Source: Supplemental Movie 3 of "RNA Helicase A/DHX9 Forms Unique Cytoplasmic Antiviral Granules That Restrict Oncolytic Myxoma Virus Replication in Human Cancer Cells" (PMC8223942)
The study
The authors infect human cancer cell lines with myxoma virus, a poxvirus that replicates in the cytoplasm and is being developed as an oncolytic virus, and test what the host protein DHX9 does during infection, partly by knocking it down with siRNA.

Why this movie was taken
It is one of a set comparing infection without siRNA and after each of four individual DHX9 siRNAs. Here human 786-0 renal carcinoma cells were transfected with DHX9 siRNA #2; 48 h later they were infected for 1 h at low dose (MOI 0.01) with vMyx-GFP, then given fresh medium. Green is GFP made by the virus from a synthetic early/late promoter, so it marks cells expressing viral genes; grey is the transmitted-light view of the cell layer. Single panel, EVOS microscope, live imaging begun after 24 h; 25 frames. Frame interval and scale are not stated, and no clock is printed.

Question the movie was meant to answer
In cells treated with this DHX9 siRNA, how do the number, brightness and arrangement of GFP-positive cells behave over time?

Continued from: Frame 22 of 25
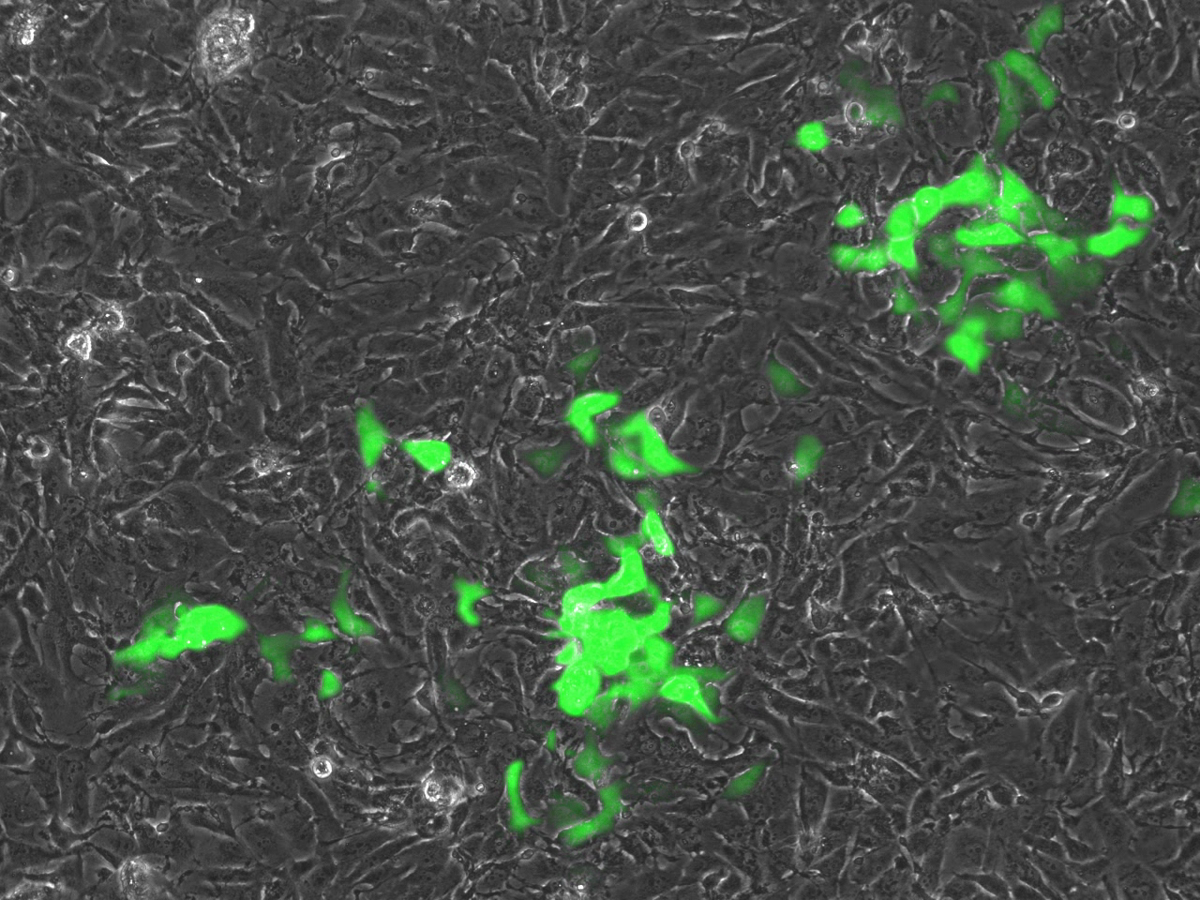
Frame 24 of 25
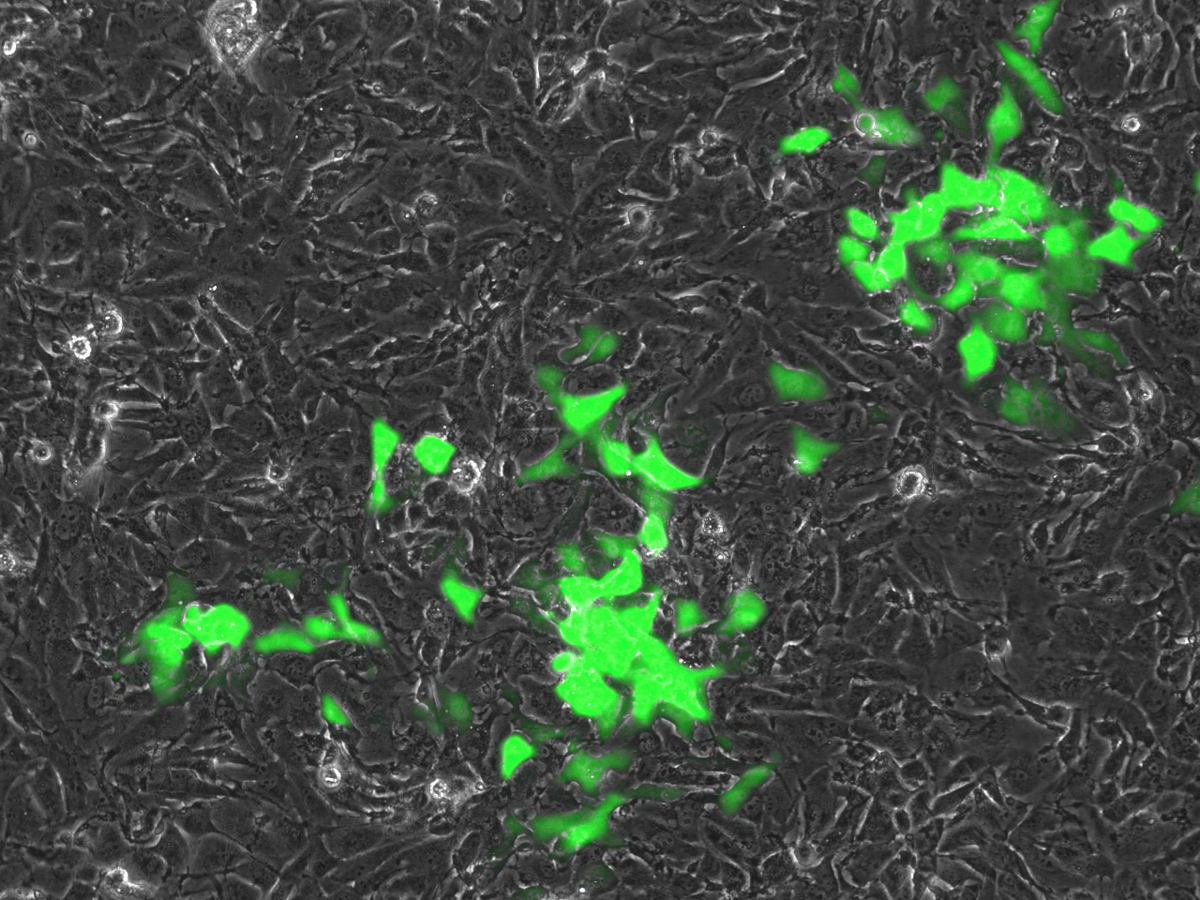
The virus is now mostly building up expression in its recent recruits. The two cells between the foci and the one below the second focus brighten at both steps, as do cells above that focus and beneath the central one. The first step also sharpens the whole field, but the rise continues at the second, when overall signal barely changes, so these late entrants are progressing infections. A few new faint cells appear, including near the chain beside the long-isolated source, whose links strengthen into a nearly continuous string. That source's neighbours also fill in, consistent with local relay.

Infected cells keep reshaping: the former migrator becomes compact, and an elongated cell below the central focus shortens. In the second focus, weak GFP fills part of the dark interior, but a granular cell body just beneath it, enclosed by strong expressors, remains dark, so it is late, resistant or uninfected. Beside the central focus, a few unlabelled cells turn granular and refractile and are possibly dying; nothing here reports whether they carry virus.

From about a dozen initial expressors, infection has reached several dozen cells without clear lysis of strong expressors, though most of the sheet remains dark. Whether DHX9 loss accelerated this spread needs the matched no-siRNA movie.

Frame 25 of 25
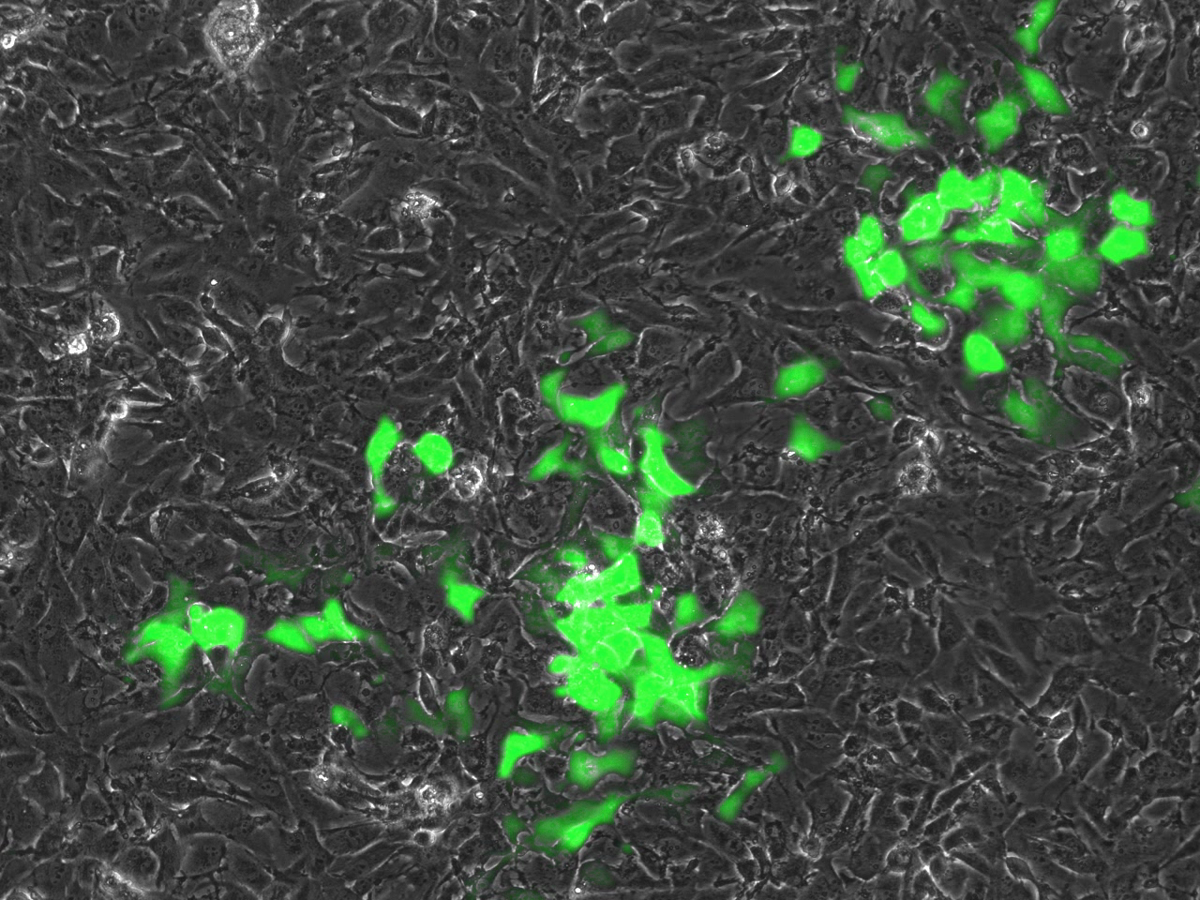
The virus ends the movie still recruiting at its margins, while many established hosts pull themselves into compact shapes. A broad cell beside the crescent-shaped host above the central focus begins weak GFP expression, as do cells near the long-isolated source's chain. Between the foci, a barely labelled cell becomes clearly positive and the upper of the two recent recruits brightens.

In the second focus, rim cells draw into a tight cluster, its outer pair becomes blockier, and several infected cells nearby shorten or round. Individual borders also stand out within the central mass, probably through contraction and weakened adhesion, though sharper focus may contribute. Strong GFP persists, so this is remodelling without clear lysis.

The enclosed dark cell stays GFP-negative, and a refractile unlabelled cell between the foci turns granular and irregular, possibly dying without detectable viral expression. Overall, spread under this siRNA is progressive, mostly local and unfinished; DHX9's contribution still needs the control.

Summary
Myxoma virus spreads through this 786-0 sheet as a relay: an infected cell transcribes viral genes in its cytoplasm, later makes virions, and passes them mostly to nearby cells. The GFP reports viral expression, not virion output. The clock is unknown, so times are frame numbers from about 24 h after infection. At frame 1, roughly a dozen cells expressed GFP, mostly in two foci. By frame 7, both foci had recruited neighbours and a solitary flat cell had become positive. By frame 16, weak expressors had appeared around nearly every source, including that cell, suggesting a delay while new virus was made. From frames 19 to 25, recent recruits brightened and further cells joined at the margins and between foci, reaching several dozen. Infected cells migrated, stretched and later often became compact, probably through altered actin and adhesion. They kept strong GFP without clear lysis, although a few unlabelled cells near the foci turned granular from frame 23 and were possibly dying. Most of the sheet stayed unlabelled.

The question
With DHX9 siRNA #2, GFP-positive cells rise from about a dozen (frame 1) to several dozen (frame 25), and GFP-positive area grows nearly sevenfold, about 8% per frame on average, with dips at hazy frames 13, 20 and 22. Individual hosts brighten, but the brightest reach the display ceiling, so their later gains cannot be judged. Two foci enlarge and fill in, a third grows around the solitary cell, and scattered positives appear between them.

The no-siRNA movie starts with one clearly positive cell and ends with fewer than a dozen; its 105 frames hold only 24 distinct images. Its GFP area grows about sixfold, about 8% per distinct image, while the other three siRNA fields start with several positive cells to about a dozen and grow about three- to fivefold. This field therefore ends with far more infection than the control, but it also began with more and its proportional growth is no faster. Much of the gap predates imaging or reflects the field chosen. In separate work, DHX9 knockdown enlarged myxoma foci in 786-0 cells at this dose (PMC5691082), which agrees with more infection here. One field per condition, unstated intervals, no non-targeting siRNA movie and no proof of knockdown leave cause open.

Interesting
1. A cell enclosed by strong expressors in the second focus stays dark through frame 25, although part of the dark interior beside it gains GFP at frame 23. It may be resistant, late or uninfected. Its darkness is fairly certain, the cause is not. Staining for viral DNA and early protein, with single-cell DHX9 and interferon-response markers, would separate these.

2. The solitary cell is first detectable at frames 2 to 3 and reaches the display ceiling at frame 8. A faint cell appears nearby at frame 11, and dim neighbours flank it around frames 15 to 16. The roughly 8 to 13 frames between could measure the delay from expression in one host to expression in the next. Confidence is moderate, because another source could have seeded those neighbours. Timed imaging with a late-only reporter, and antibody against released virus, would test it.

3. Some infected cells migrate before compacting; the migrator is elongated at frame 7, triangular at frame 16 and compact by frame 25. Motility might carry virus to new neighbours: in the related vaccinia virus, the viral protein F11 drives migration of infected cells and faster spread (PMC2794559). The shape changes are clear, but a role in spread here is speculative. Tracking infected and uninfected cells, then inhibiting motility while checking virus yield, would test it.

